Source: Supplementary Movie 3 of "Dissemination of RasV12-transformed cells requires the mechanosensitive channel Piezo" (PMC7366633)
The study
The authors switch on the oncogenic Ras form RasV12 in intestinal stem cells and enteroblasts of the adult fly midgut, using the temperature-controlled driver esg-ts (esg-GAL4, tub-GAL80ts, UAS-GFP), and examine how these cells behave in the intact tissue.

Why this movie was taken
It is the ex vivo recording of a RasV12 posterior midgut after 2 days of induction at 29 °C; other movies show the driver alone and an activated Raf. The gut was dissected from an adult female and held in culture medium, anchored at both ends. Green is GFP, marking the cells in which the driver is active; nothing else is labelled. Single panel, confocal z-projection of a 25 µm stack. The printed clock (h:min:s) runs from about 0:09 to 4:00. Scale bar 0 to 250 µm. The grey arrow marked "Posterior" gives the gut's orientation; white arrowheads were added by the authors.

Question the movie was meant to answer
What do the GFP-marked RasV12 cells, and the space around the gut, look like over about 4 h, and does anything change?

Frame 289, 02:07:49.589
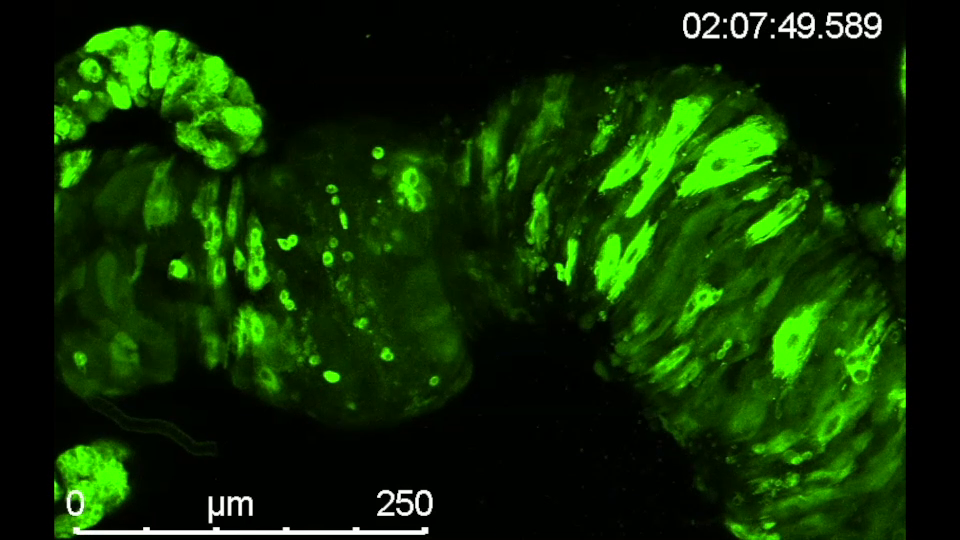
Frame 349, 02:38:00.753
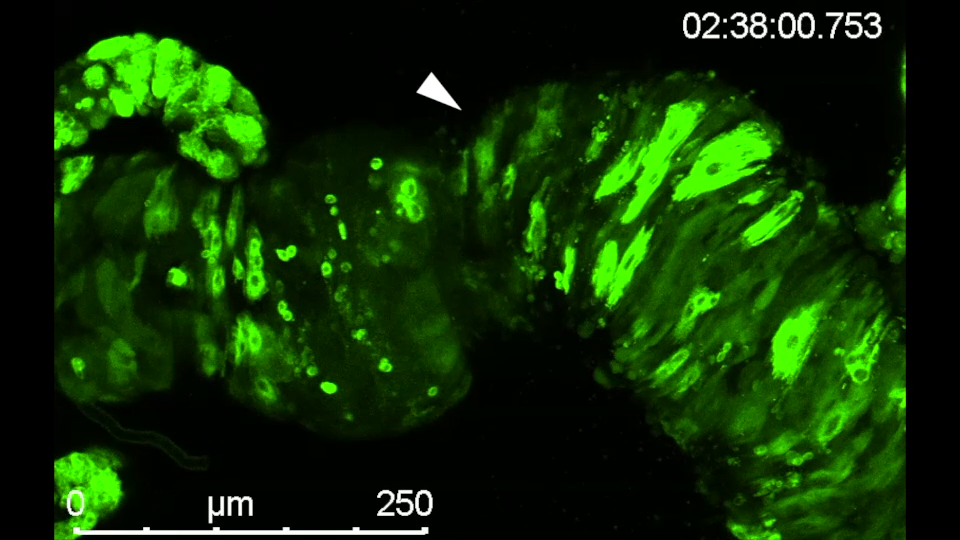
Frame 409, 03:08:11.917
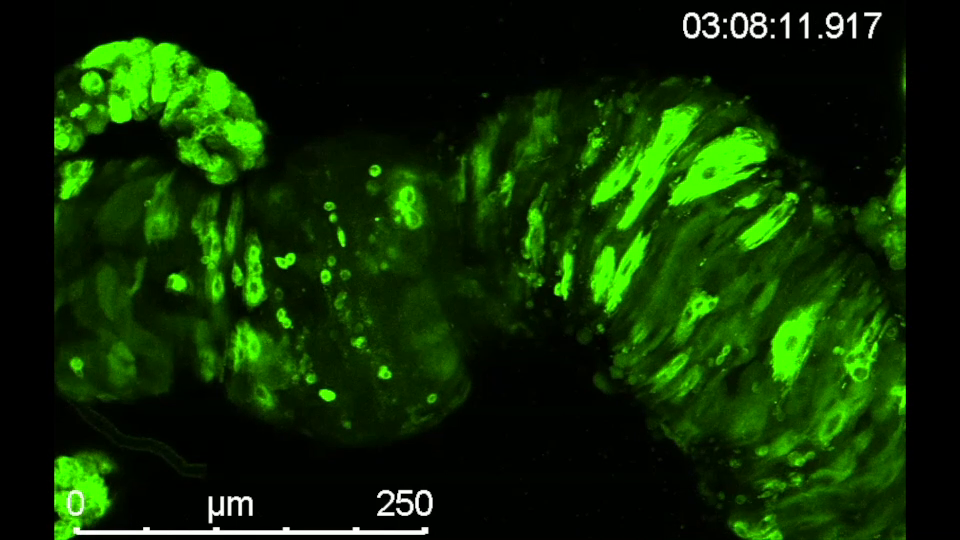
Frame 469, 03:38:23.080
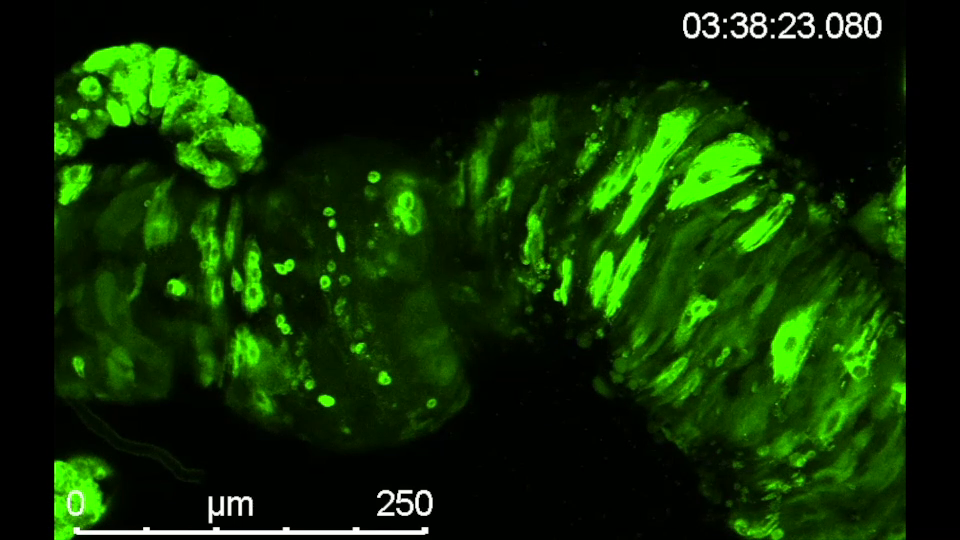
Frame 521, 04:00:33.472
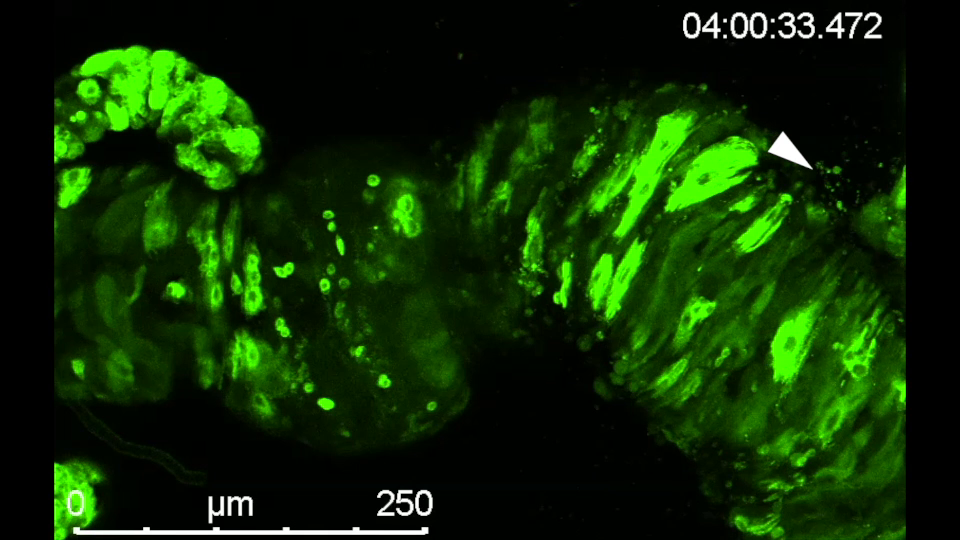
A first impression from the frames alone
A burst of about fifteen to twenty small GFP bodies spreads outside the gut within minutes. Seen: a body 5 to 7 µm across with a few beads is present by 3:38. From 3:48 to 4:00 many bodies of 2 to 5 µm spread 25 to 30 µm outward while nearby marked cells stay still. Inference: many pieces in minutes from one spot looks more like break-up of one shed body or of a hidden dying cell than independent budding by several cells. It differs from the single slow release at the inner curve, so two routes of loss may operate. Caution: the printed clock shows an irregular step of about one minute near 3:45, so acquisition may have restarted or refocused just before the burst. The increase nevertheless continues in later images.

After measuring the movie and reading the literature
A cloud of cell fragments leaves the gut
At one spot in one fly gut carrying a cancer-causing gene, glowing bodies that had gathered on the outside spread into a cloud within about 15 minutes; they are most likely the large vesicles the authors already describe, though their parent cell cannot be seen.

The cloud is real, but it is one event: one of four flagged sites in one gut. With the same detector and window at all four sites, the largest five-scan gain is 15 here, against 7, 5 and 4. Detections go from 14 at 3:44 to 27 at 3:54 and stay at 25. The irregular clock step is genuine, but gut sharpness, brightness and position do not change across it, and the rise continues afterwards. A refocus does not explain it.

The proposed cause fares less well. The conspicuous round body does not fragment: it moves about 22 µm outward, keeping its width and brightness to 4:00. Nor does the event start from nothing. Bodies lie between gut and a neighbouring GFP-positive tissue well before the spread, brighter material arrives at 3:26-3:32, and a second rise accompanies dispersal. I tested whether the cleft sprang open: the gap widens slowly, with no step, so no trigger is identified.

The claim of two routes is not shown. At the inner curve a cluster of beads appears beside a marked cell at 3:14-3:20, moves off by 3:26, and the cell stays whole. The authors' close-up labels this 'ELEV formation'. It is about half the size of the event here (gain 7 against 15), so the sites differ in amount. With one event each, a difference in kind cannot be drawn.

Independent repetition is not testable: no other whole-gut RasV12-only movie exists in the set, and Movie 1 is a crop of this gut. The driver-alone, Raf and piezo-RNAi guts show no such cloud by eye, but every automatic comparison failed to separate them, and some gave larger gains in those guts.

The best reading is a group of bleb-derived vesicles leaving the gut surface. What is seen is accumulation, then dispersal. Bleb origin and a living parent are inferred. A hidden dying cell is not excluded: nothing marks death, DNA or membrane, and the p35 experiment counts disseminated cells, not vesicles. Arrival from unseen depth also needs the original stack.

The paper already reports such bodies, sizes them (3.1 ± 1.5 µm), counts them at 1 and 4 h, draws them in its model, and flags this site. Large oncosomes are the known parallel and beaded apoptotic fragments the known rival. What remains is a caution from one case: an endpoint count can include a group appearing within minutes at a single spot.

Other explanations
(a) Disassembly of a hidden dying or shed marked cell, about 22%. For: one focus, many pieces within about 10 min, rising signal, larger than the other three sites. Against: no visible cell vanishes; the largest body keeps its size. UNTESTED: no death or DNA marker; the p35 experiment (Supplementary Fig. 2c) counts disseminated cells, not vesicles.
(b) Break-up of the visible round body, under 3%. Refuted by size and brightness.
(c) Bodies arriving by flow or from above/below the imaged depth, about 12%. For: signal rises, floating specks are present, the projection hides depth. Against: the cloud expands from the cleft, not the frame edge. Needs the z-stack.
(d) Focus or restart artefact, about 2%: sharpness, mean and position unchanged.
(e) Shedding by the adjacent tissue instead of the gut: not excluded; the halo at 3:29-3:45 lies on the gut side.
(f) Two routes of loss: not shown. The size difference (15 against 7) is measured, but both sites release groups within minutes, and with one event each a difference in kind cannot be drawn.

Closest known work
Nearest: PMC7366633 (source, opened): same gut, same bodies, called ELEVs. Left over as new: only that at one site many appear together within about 10 min, n = 1.
PMC4484459 (opened, passages): large oncosomes, 1-10 µm, non-apoptotic blebbing; same size and origin, but cultured human cancer cells.
PMC10753850 (opened, passages): commentary on blebs that detach as vesicles and may stay near the parent cell or drift away; no fly gut.
PMC4490561 (opened, passages): apoptotic monocytes rapidly form beaded protrusions (beads 1-4 µm in the non-uniform type) that shear off; resembles rival (a), but cultured apoptotic cells.

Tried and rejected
Focus/restart artefact: rejected. The sharpness change in frames 421-457 coincides with the author's arrowhead inside my gut window (inference). Break-up of the round body: rejected. Cleft opening as trigger: tested, no step, dropped. Measurements that went against me: Movie 2 margin counts 143 to 95 (mask failure on sparse labelling), then 31 to about 40; the piezo-RNAi gut rose from 12 to 30 with the repaired mask, while flat (12 to 14) with the first; burst scan gains of 14, 13, 12 in Movies 2, 4, 7 and 16-17 elsewhere in the main movie; tile scan gains up to 15 in Raf and 12 in piezo RNAi against 9 for the event. These detectors respond to cell texture and edges, so I draw no cross-movie count. A check returned nothing. Movies 6, 8, 9 not opened (limit of five).

